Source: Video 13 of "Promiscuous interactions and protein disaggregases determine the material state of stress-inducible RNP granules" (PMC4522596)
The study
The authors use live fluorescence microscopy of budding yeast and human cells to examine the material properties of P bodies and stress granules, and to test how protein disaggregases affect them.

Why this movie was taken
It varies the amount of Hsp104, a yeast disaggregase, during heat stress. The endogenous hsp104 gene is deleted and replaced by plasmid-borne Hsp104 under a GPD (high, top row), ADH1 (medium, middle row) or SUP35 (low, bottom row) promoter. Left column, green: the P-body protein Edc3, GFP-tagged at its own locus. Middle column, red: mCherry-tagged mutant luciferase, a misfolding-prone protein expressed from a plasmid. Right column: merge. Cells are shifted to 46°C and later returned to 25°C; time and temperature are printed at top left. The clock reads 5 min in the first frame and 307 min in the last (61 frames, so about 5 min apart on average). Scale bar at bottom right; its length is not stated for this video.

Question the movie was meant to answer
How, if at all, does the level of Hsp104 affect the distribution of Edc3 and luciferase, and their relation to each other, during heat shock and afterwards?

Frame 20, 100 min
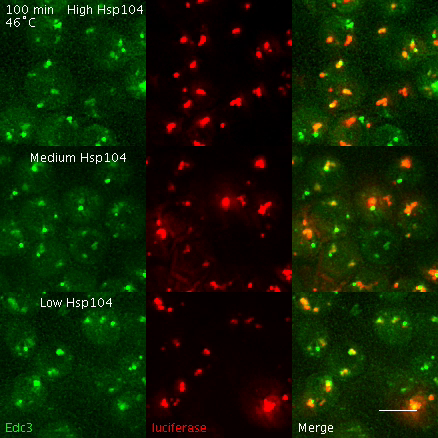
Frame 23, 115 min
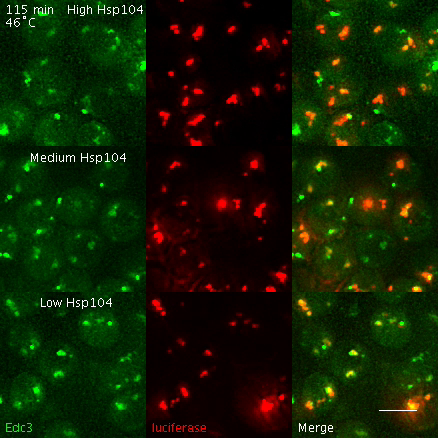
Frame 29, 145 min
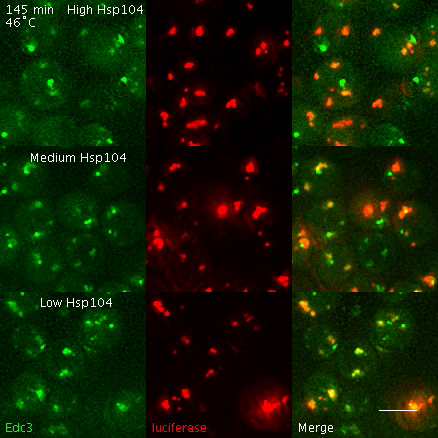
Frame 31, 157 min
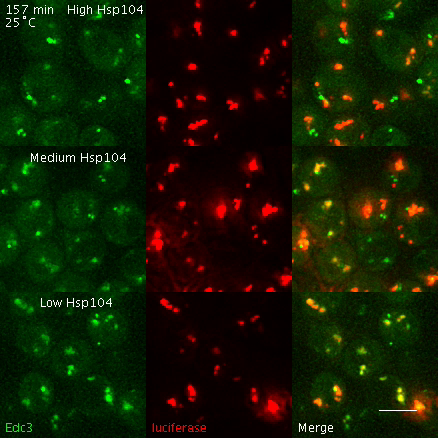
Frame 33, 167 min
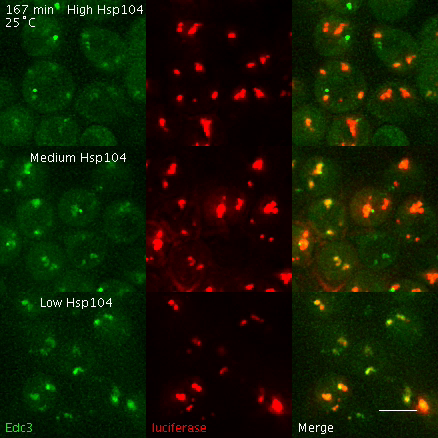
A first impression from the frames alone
Edc3 first mixes with luciferase deposits, then separates from them while the temperature stays at 46°C. Seen: by 95 to 100 min Edc3 overlaps luciferase at all doses. In high-Hsp104 cells the overlap weakens from about 105 to 115 min and separate Edc3 bodies brighten, with no cooling and little change in luciferase. Low-Hsp104 cells stay mixed. Inference: abundant Hsp104 either selectively frees Edc3 or its partners from a shared deposit, or stops their re-entry. The sorting is selective, because luciferase only shrinks more than an hour later. This delay between mixing and unmixing would be missed by comparing only end-of-heat images. The movie cannot tell direct Edc3 extraction from action on another scaffold protein.

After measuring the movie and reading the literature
Edc3 joins heat deposits, then partly leaves
In heated yeast making a lot of the protein-untangling machine Hsp104, the P-body protein Edc3 still collects on clumps of misfolded luciferase, but on 9 of 11 followed clumps it then declined over about 45 minutes of unbroken heat while the luciferase stayed.

The decisive tests (blocking Hsp104 mid-heat, marking stress granules, photoconverting Edc3, imaging more fields) cannot be run on this material. What follows rests on one field per dose and a few cells.

Severe heat makes yeast proteins clump. The first reader saw Edc3, a P-body protein, mix with luciferase deposits at every Hsp104 level, then leave them in high-Hsp104 cells while heat stayed on.

The pixels support that sequence. At 46°C Edc3 appears on existing deposits within about ten minutes in all three rows. It then falls on 9 of 11 tracked high-Hsp104 deposits, to 0.61 of its early level with luciferase unchanged, against 2 of 6 low and 4 of 10 medium deposits. Tile estimates give about 0.67 for high and 1.0 for low at three thresholds. High versus low is significant, high versus medium is not (p=0.075). Whole-row medians drift down in every row, most in the high one; growing luciferase masks probably cause part of that. Focus softens equally elsewhere without Edc3 loss. Separation is partial, and luciferase falls clearly only after about 190 minutes.

Two of three other movies agree indirectly. In wild type, Edc3 foci fall 38-43% and the stress-granule protein Nrp1 41% during 46°C, against 16% and 4-16% in Δhsp104. But Δsse1 cells, which have Hsp104, gain foci, and Δsse2 cells keep Edc3, so Hsp104 alone is not sufficient. Video 7 shows no clear loss by eye.

What is leaving? In one medium-row cell without visible luciferase, immobile Edc3 foci form at the same time and dissolve later. With the paper's Edc3-Pub1 overlap in Δhsp104 cells, I infer that Edc3 sits in stress-granule material on the luciferase, and that Hsp104 action reduces it first. That cause is untested. Net loss cannot tell exit from blocked re-entry, or direct action from action on a scaffold. Transfer into P bodies is not shown: free bodies existed before and fluctuate.

The source paper gives the endpoint: more Hsp104, less Edc3 with luciferase after one hour (Fig. 7E). It says such proteins are normally prevented from entering the stress-granule state. Here some enter first and are then lost, although early Edc3 was 1.2-1.4 times higher at low dose, so an effect on entry remains possible. Dcp2 in heat granules at ten minutes was known, as was Hsp104-dependent disassembly in recovery. What remains new is the loss during constant heat: modest, real in this field, and needing replication.

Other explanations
(a) Edc3 exchanges continuously and Hsp104 lowers re-entry: about 20%. For: mobile Edc3 bodies repeatedly touch deposits. Against: nothing direct; net loss cannot separate exit from blocked re-entry.
(b) Field or cell difference rather than dose (larger high-row cells, more luciferase, unequal adaptation after the 25-30-38-46°C ramp): about 15%. For: one field per dose; paper Fig. 6G says gradual warming prevents co-assembly; high vs medium not significant. Against: wild type vs Δhsp104 in Videos 11 and 12 differ in the same direction; the medium row has similar luciferase area.
(c) Imaging (focus, bleaching, P bodies overlying deposits in maximum projections): about 5%. For: sharpness drops about 15% as the fall begins. Against: sharpness drops as much in the other rows without Edc3 loss; position-stable signal and three thresholds agree.
(d) Handover of the same Edc3 from deposits to P bodies: cannot tell; free bodies pre-exist, and their signal fluctuates.

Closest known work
Nearest: PMC4522596 (source, opened): same endpoint dose effect, and stress granules dissolving before misfolded proteins, but in recovery. Left as new: Edc3 entry at high dose followed by loss during constant heat, in one field.
PMC8153170 (opened, passages): Hsp104-dependent disassembly of 46°C granules associated with P bodies; recovery only, no dose series or misfolded reporter.
PMC3581570 (opened, passages): Dcp2, a P-body protein, co-localises with heat granules after 10 min at 46°C, so early mixing is known; no unmixing during heat in passages read.
PMC7568574 (opened, passages): Hsp104 ATP use sets aggregate size during stress itself; glucose starvation, other substrates.
PMC5440654 (opened, passages): Hsp110 needed for Hsp104 disaggregation, which fits the Δsse1 behaviour; no Edc3.
PMC10746526 (abstract opening only): translation recovers during continued ethanol stress.
Cherkasov 2013, cited by the source, not found by search and not read.

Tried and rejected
Dose-independent entry: narrowed, because early tile and tracked values are higher at low dose. Pixel correlation near deposits did not separate doses. Free-Edc3 gain as proof of transfer: too noisy. Bleed-through rejected; bleaching and defocus judged insufficient because they are as large in rows that keep Edc3. The low-row jump after 145 min was not interpreted: the view shifts at cooling. My earlier Video 12 figure of 353 belongs to 41 min, not 26 min; corrected here.

